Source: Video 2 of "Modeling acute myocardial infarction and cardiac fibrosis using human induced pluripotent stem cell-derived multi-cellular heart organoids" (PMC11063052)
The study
The authors differentiate human induced pluripotent stem cells (hiPSCs) into two kinds of 3D organoid: cardiac organoids (COs), made with their earlier protocol, and heart organoids (HOs), made with a modified protocol (BMP, VEGF, FGF and TGF-beta medium from day 8 to 14) meant to allow several cardiac lineages to coexist. They compare the two and later use them for injury models.

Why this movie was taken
It belongs to the basic description of untreated organoids at about day 30 of differentiation. The paper cites Videos 1 and 2 together for COs and HOs; from the order, this one is probably HOs, but neither the caption nor the frames say so. It is a single transmitted-light field with no fluorescent marker; the dark rounded bodies are the organoids. Printed label: 4X, scale bar 200 µm. There are 152 frames; the frame interval is not stated and no clock is printed.

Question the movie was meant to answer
Do the organoids show any spontaneous movement at this stage and, if so, in which organoids and with what timing?

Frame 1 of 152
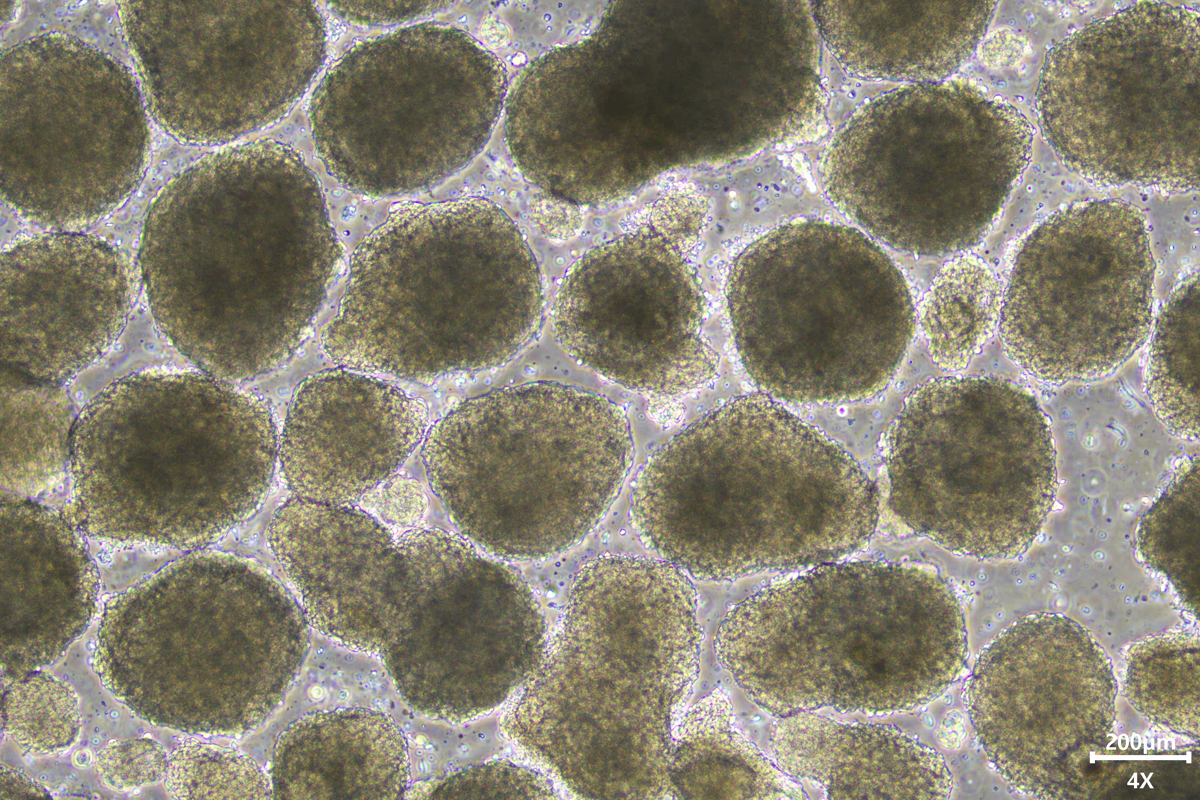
Each dark body is a compact three-dimensional tissue grown from human iPSCs, about 30 days into cardiac differentiation, and most are roughly 300 to 450 µm across by the scale bar. In organoids of this kind, cardiomyocytes are expected alongside stromal and endothelial-type cells, but nothing is labelled here, so cell types cannot be assigned. iPSC-derived cardiomyocytes typically beat without a nerve or pacing: spontaneous depolarisation opens calcium channels, released calcium drives the sarcomeres, and gap junctions spread the impulse so that a connected tissue shortens as a unit. The movie asks which organoids do this, and whether separate organoids share a rhythm or each follows its own pacemaker.

The tissues look cohesive, with smooth, continuous outlines and little shedding. The opaque centres mostly reflect thickness, since small aggregates transmit more light, so darkness alone is no evidence of a necrotic core. Several organoids are bilobed, probably through fusion of neighbours, and others press against each other; such contacts could couple two tissues electrically, or merely let one tug the other. A single frame cannot show contraction, so this serves as the reference shape, its beat phase unknown.

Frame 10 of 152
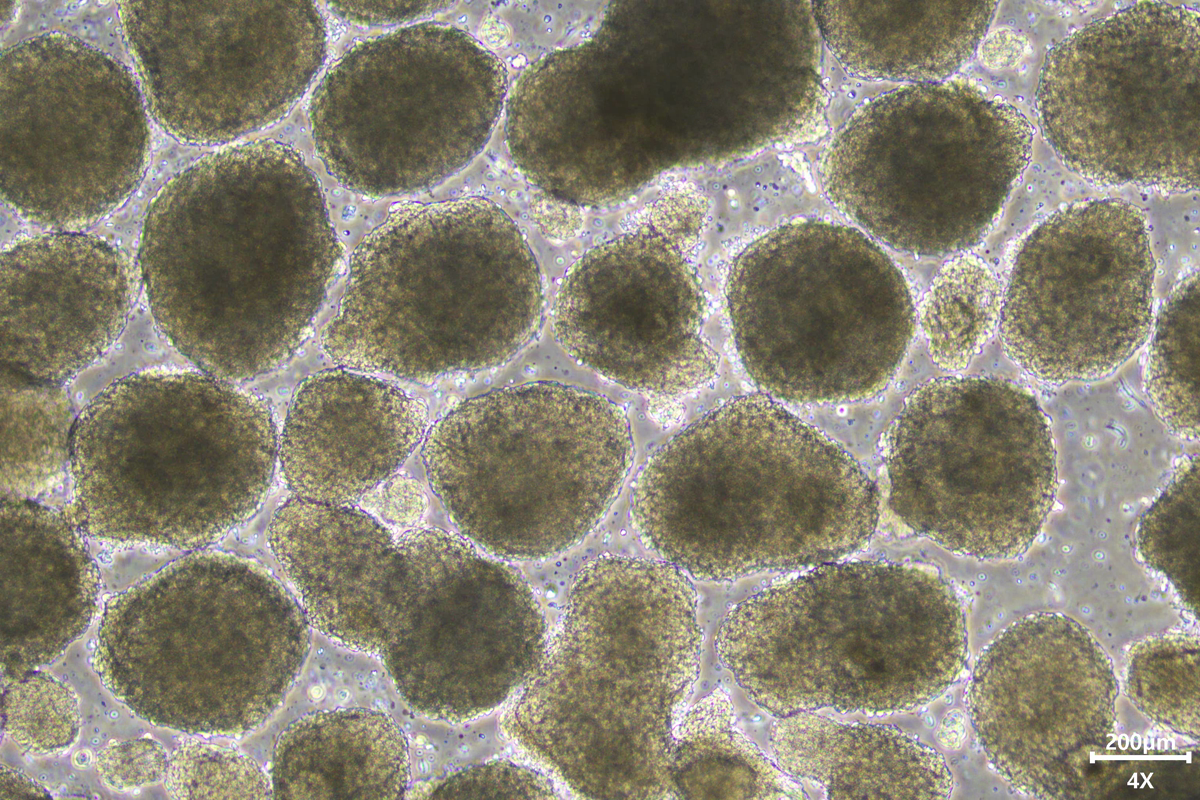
The large fused tissue begins a contraction at about frame 8. Within three frames its free left lobe shifts by about 4 µm, while the opposite end moves the other way around a core that is too opaque to follow. So fast an onset, confined to one tissue, fits coupled cardiomyocytes firing nearly together: calcium enters, stores release more, and the sarcomeres shorten.

The oval organoid below the pointed one is doing the reverse. Its pale lobe sits about 3 µm outward at frame 1 and eases back by about frame 9, so it was probably caught late in a beat, with calcium being pumped back into stores. Frame 1 is therefore not a resting shape for every organoid. Just after the fused tissue fires, the pale organoid at the lower end of the open medium and the waisted pale one next to the two-lobed organoid also start to shift.

Most other tissues, including the small lobed organoid near the centre, stay still. The active organoids are thus in different phases, but one onset each cannot yet show a rhythm, and without a frame interval no rate can be given.

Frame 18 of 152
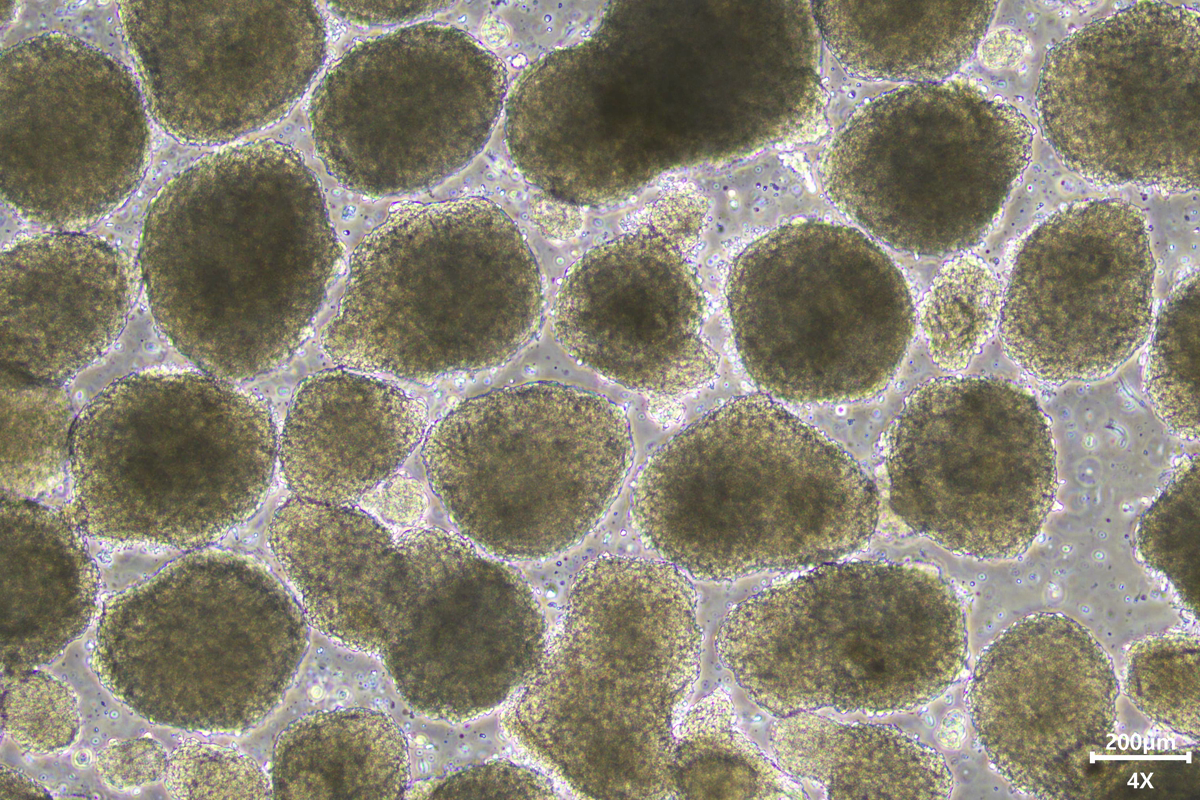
The rounded organoid at the lower left, beside the two-lobed one, contracts at frames 17 to 18. Its lower margin is pulled about 5 µm inward, while its left side shifts outward by a similar amount, so part of the tissue shortens and the loosely held body is rocked toward its neighbour. The onset takes two or three frames and the new shape is then held, as expected when many cardiomyocytes fire together and stay activated. Tissues touching it move by a micrometre or less, which suggests a passive tug.

Meanwhile the fused tissue holds its contracted shape until about frame 17 and then starts to let go. The pale organoid at the lower end of the open medium, whose free margin was drawn about 5 µm toward the tissue's middle, also begins to ease back at about frame 18, while the waisted organoid is still held. Several tissues therefore stay shortened for eight or more frames, each starting and ending at its own time. Their separate phases suggest independent pacemakers.

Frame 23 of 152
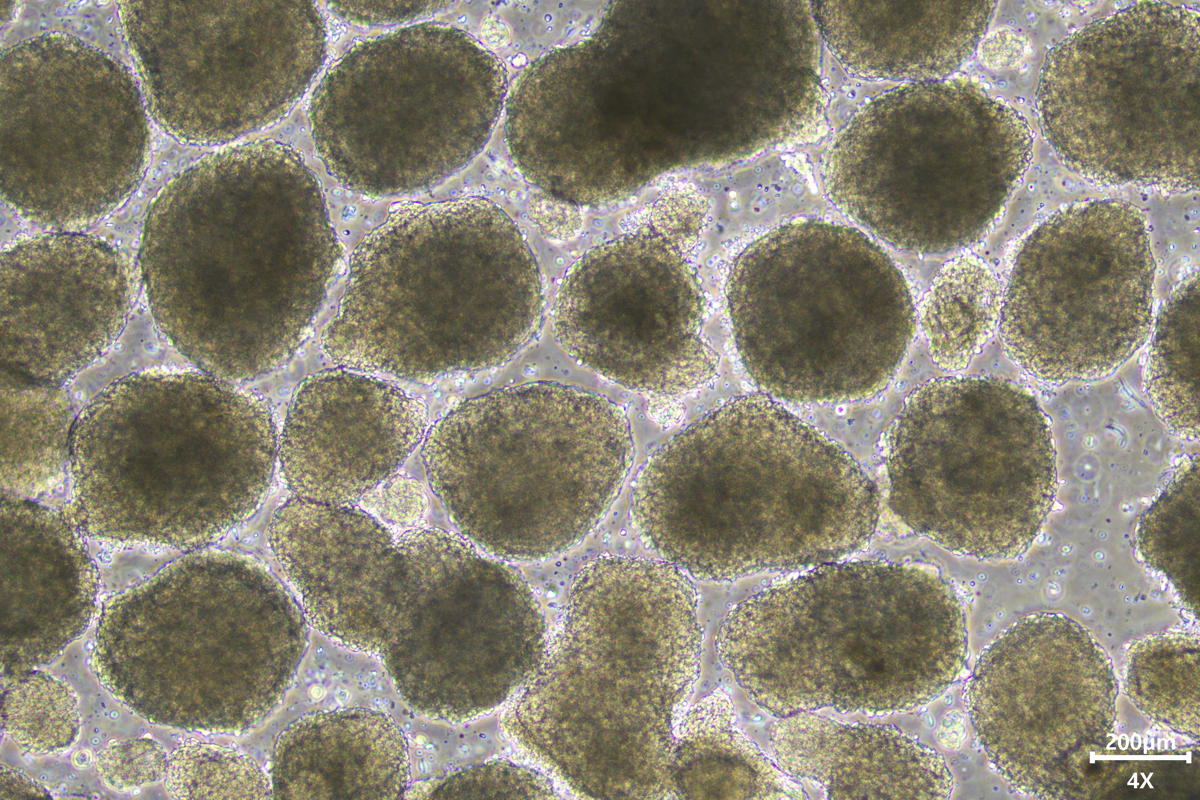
The organoid above the small translucent aggregate contracts at frame 21. Within about two frames its lower margin slides roughly 7 µm and its upper margin 4 to 5 µm, while its right margin is drawn the opposite way. Different sides moving differently means the tissue is deforming, which stage drift or simple sliding would not produce, and the sudden onset fits a coupled group of cardiomyocytes firing together. The partly visible organoid above it is dragged by about 1 µm, whereas the aggregate and the organoid beside it do not respond.

The fused tissue has returned nearly to its resting outline by about frame 22, completing a pull, hold and release. The pale organoid at the lower end of the open medium is also relaxing, and the waisted one begins to at about frame 22. The lower-left organoid is still held short from its beat at frame 17. Contraction and relaxation thus overlap in neighbouring tissues, so at least these organoids beat without a shared trigger.

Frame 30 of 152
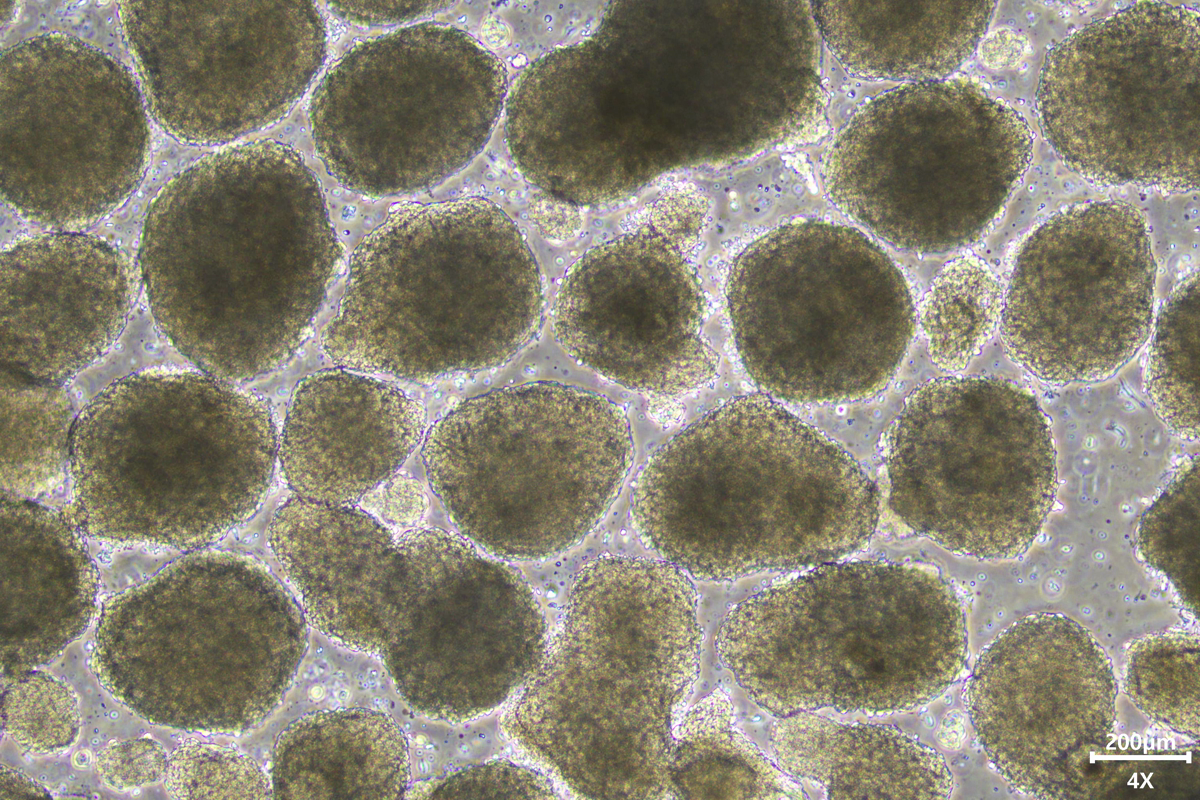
The organoid beside the small translucent aggregate contracts at about frame 24. Over three or four frames it shifts 3 to 5 µm toward the open medium and stays there through frame 30. The aggregate is dragged about 2 µm the same way, while the neighbour cut off by the field edge does not move with the onset, so the force most likely arises in this organoid and reaches the aggregate through contact. The organoid above the aggregate fired about three frames earlier and remains held, so the two adjacent tissues overlap in contraction without starting together.

At frames 29 to 30 the small round organoid above the two-lobed one also fires: its free margin is pulled 3 to 4 µm inward within about two frames. The two-lobed organoid touching it starts to shift by about 1 µm, probably as a passive tug. The lower-left organoid is still held in its contracted shape.

A floating speck in the open medium drifts steadily in one direction. Flow that slow and steady cannot account for abrupt shifts confined to single tissues.

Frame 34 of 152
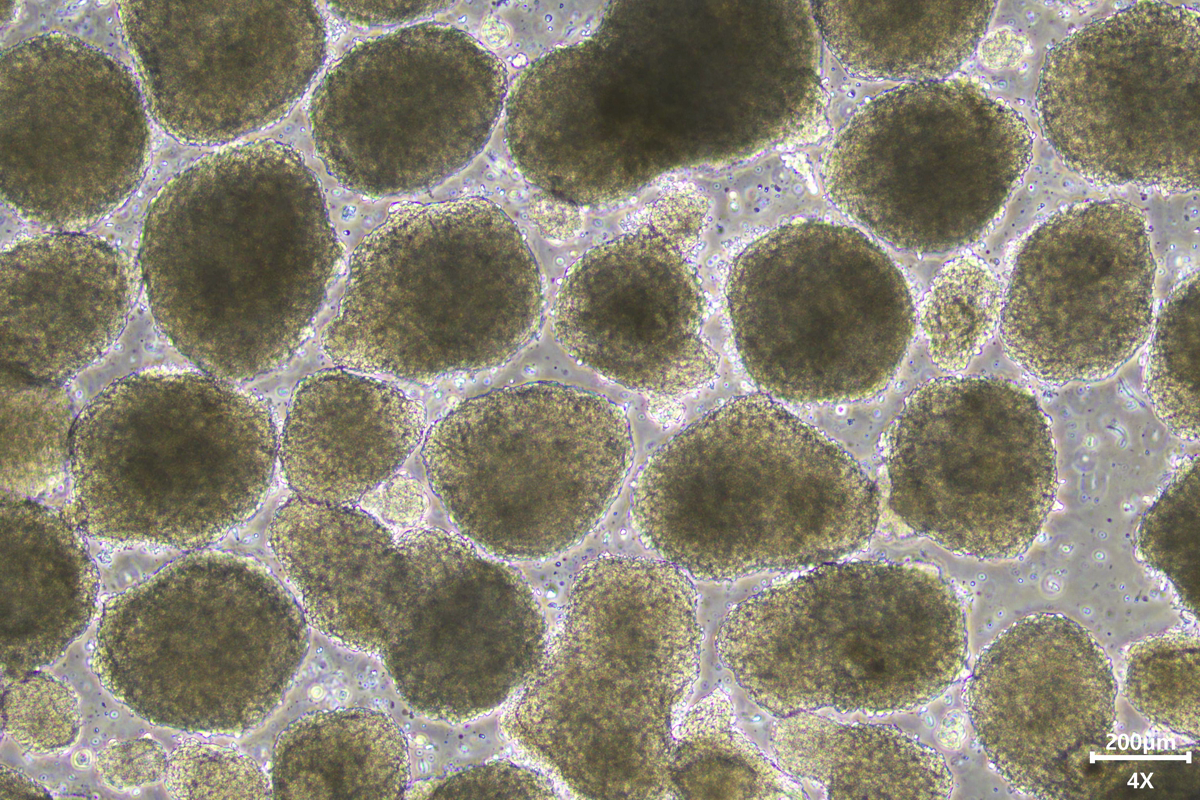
The lower-left organoid beside the two-lobed one is starting to relax. It has held its contracted shape since about frame 17; by frame 34 its displaced left margin is moving back in and its lower margin is moving back out, each by about 2 µm. That order fits calcium falling and sarcomeres releasing after a long activation, so the inward shift of the left margin now is recoil, with the pull itself some 16 frames earlier.

The organoid beside the small translucent aggregate is also returning after a much shorter hold of about seven frames, and the aggregate it dragged comes back with it. The one above the aggregate stays contracted although it fired slightly earlier. Contraction length therefore differs between organoids, perhaps through differences in action potential duration, calcium reuptake or cell composition.

The small round organoid above the two-lobed one remains held, its touching neighbour still displaced by about 1 µm. At about frame 33 the edge-cut organoid at the lower end of the open medium begins to move, while the larger pale one it touches has already relaxed.

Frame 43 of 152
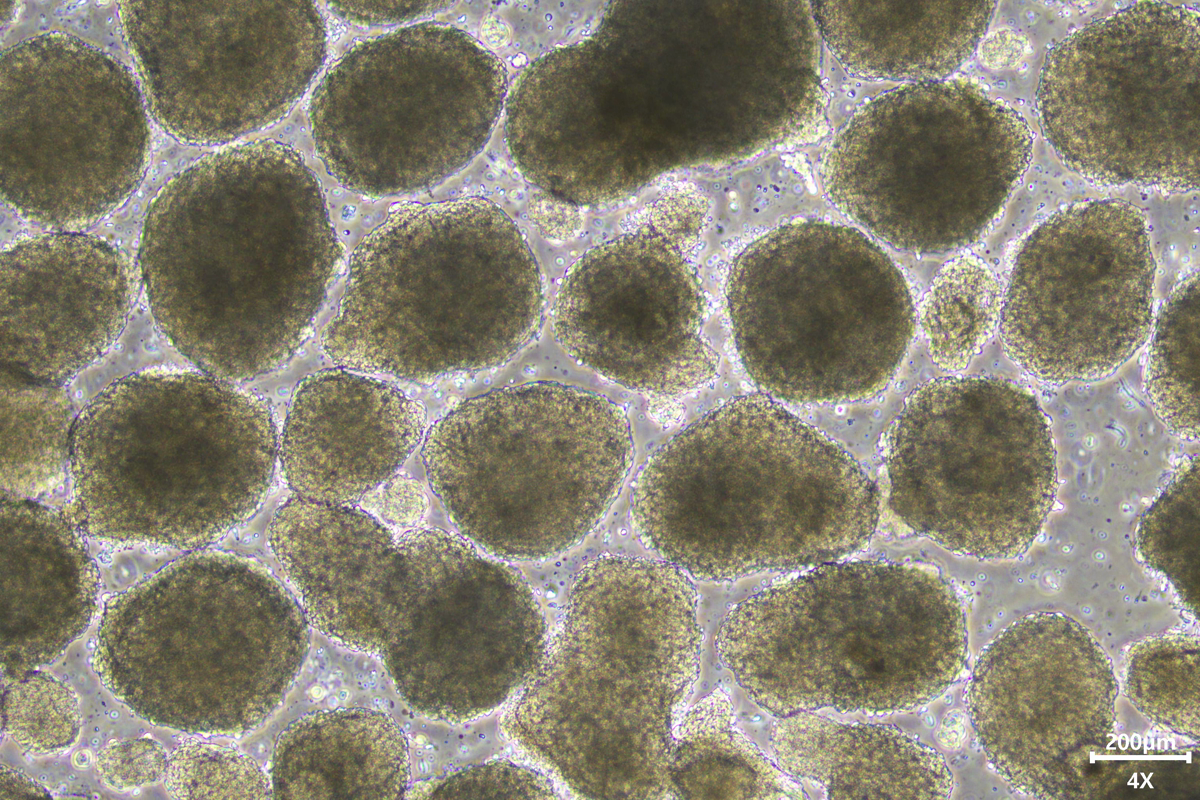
Several organoids are between beats or finishing one. The lower-left organoid beside the two-lobed one completes its relaxation, coming back to within about 1 µm of its starting outline by frame 43. That closes a cycle begun near frame 17: a pull over two or three frames, a hold of about 16, then a release over about ten. The slow release is what calcium reuptake and elastic recoil would produce, and a full return argues against rolling or settling.

The organoid beside the small translucent aggregate is at rest by about frame 40. The one above the aggregate has stayed contracted since frame 21, slackening slowly, and begins its main release only near the end of this stretch. The small round organoid above the two-lobed one is still held.

At frame 42 the pale organoid at the lower end of the open medium starts a second contraction, displacing the same margin in the same direction as at frame 9. A repeat after 33 frames supports a spontaneous pacemaker, though two beats cannot show how regular it is.

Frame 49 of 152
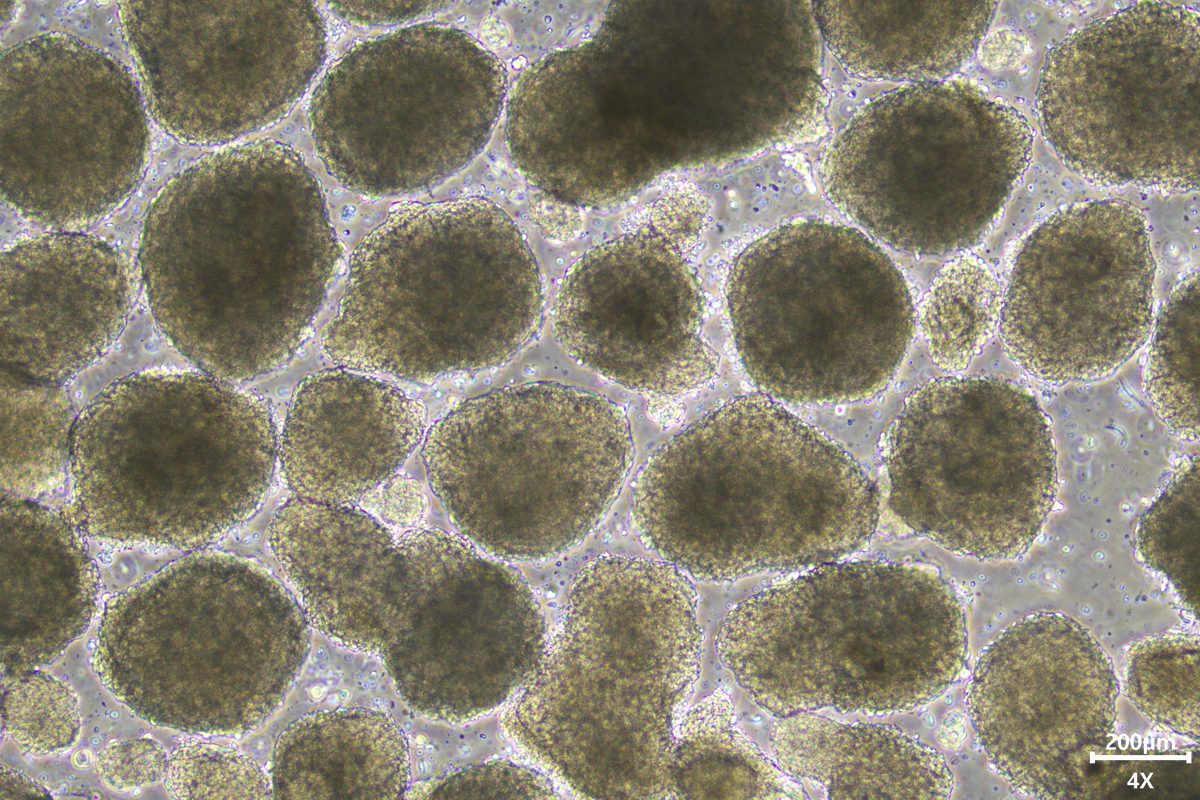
The large fused tissue contracts again at frame 47. Its left lobe shifts by 4 to 5 µm within about three frames, in the same direction as at frame 8, and its opposite end again moves the other way. The same deformation returning after 39 frames is strong evidence for spontaneous beating, with the impulse probably recruiting the same muscle each time. The waisted organoid next to the two-lobed one also repeats, at frame 44, 34 frames after its first pull, and the pale organoid at the lower end of the open medium is held short.

Others are relaxing. The organoid above the small translucent aggregate lets go around frame 45, after a hold of roughly 20 frames, and the small round one above the two-lobed organoid releases from about frame 46. Its two-lobed neighbour eases back with it, as expected of a passive tug.

The lower-left organoid stays at rest, with no second beat. Interval and contraction length differ between tissues, so each seems to follow its own pacemaker.

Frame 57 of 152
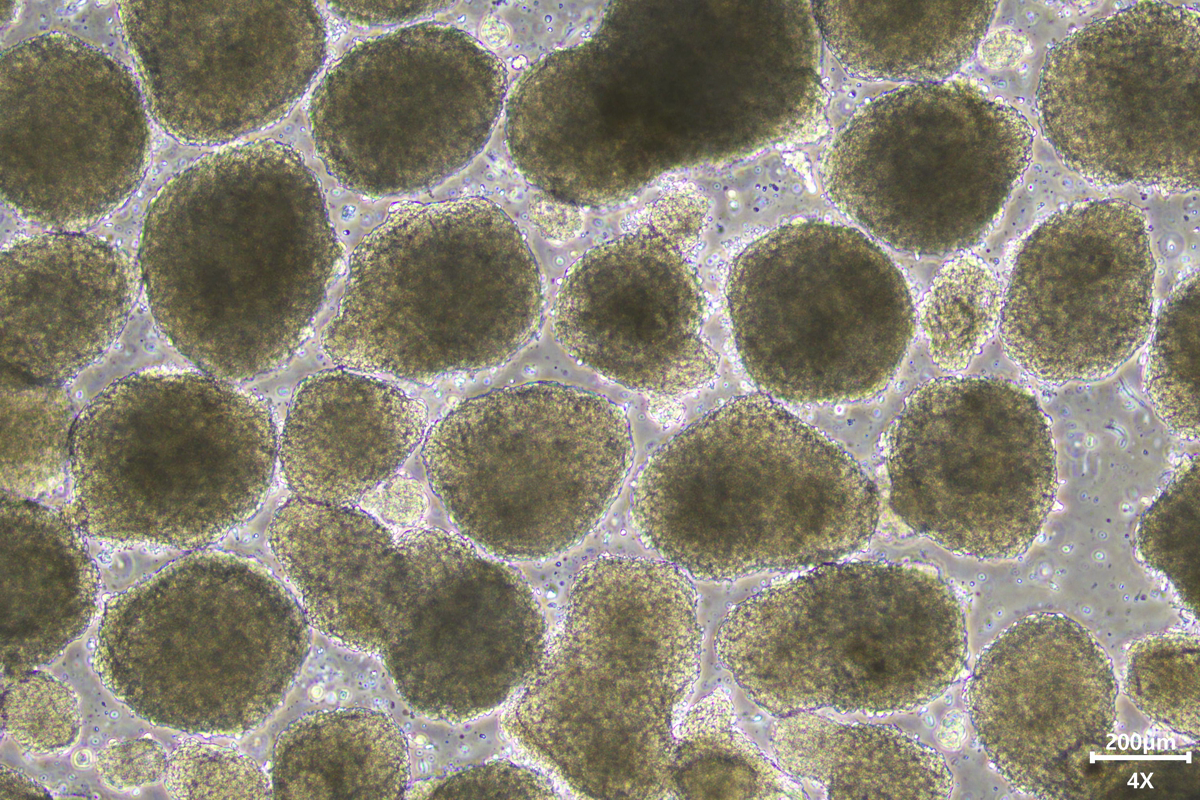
Two more organoids contract. At frame 50 the organoid cut off by the field edge next to the large ovoid one pulls its free margin by about 2.5 µm, and at frame 51 the oval organoid below the pointed one fires. In the oval one the pale lobe is pushed outward by about 3 µm while the dark end moves little. That probably means contracting muscle squeezes a softer or less active region, so shortening in one place appears as bulging in another. The lobe is already easing back by frame 57, matching the release seen at the start of the movie, so this organoid has the briefest contraction so far.

The fused tissue holds its second contraction until about frame 56, then begins to relax. The pale organoid at the lower end of the open medium releases from about frame 50 and the waisted one from about frame 55. Neither new beat coincides with the fused tissue's, and the pointed organoid next to the oval one does not join in.

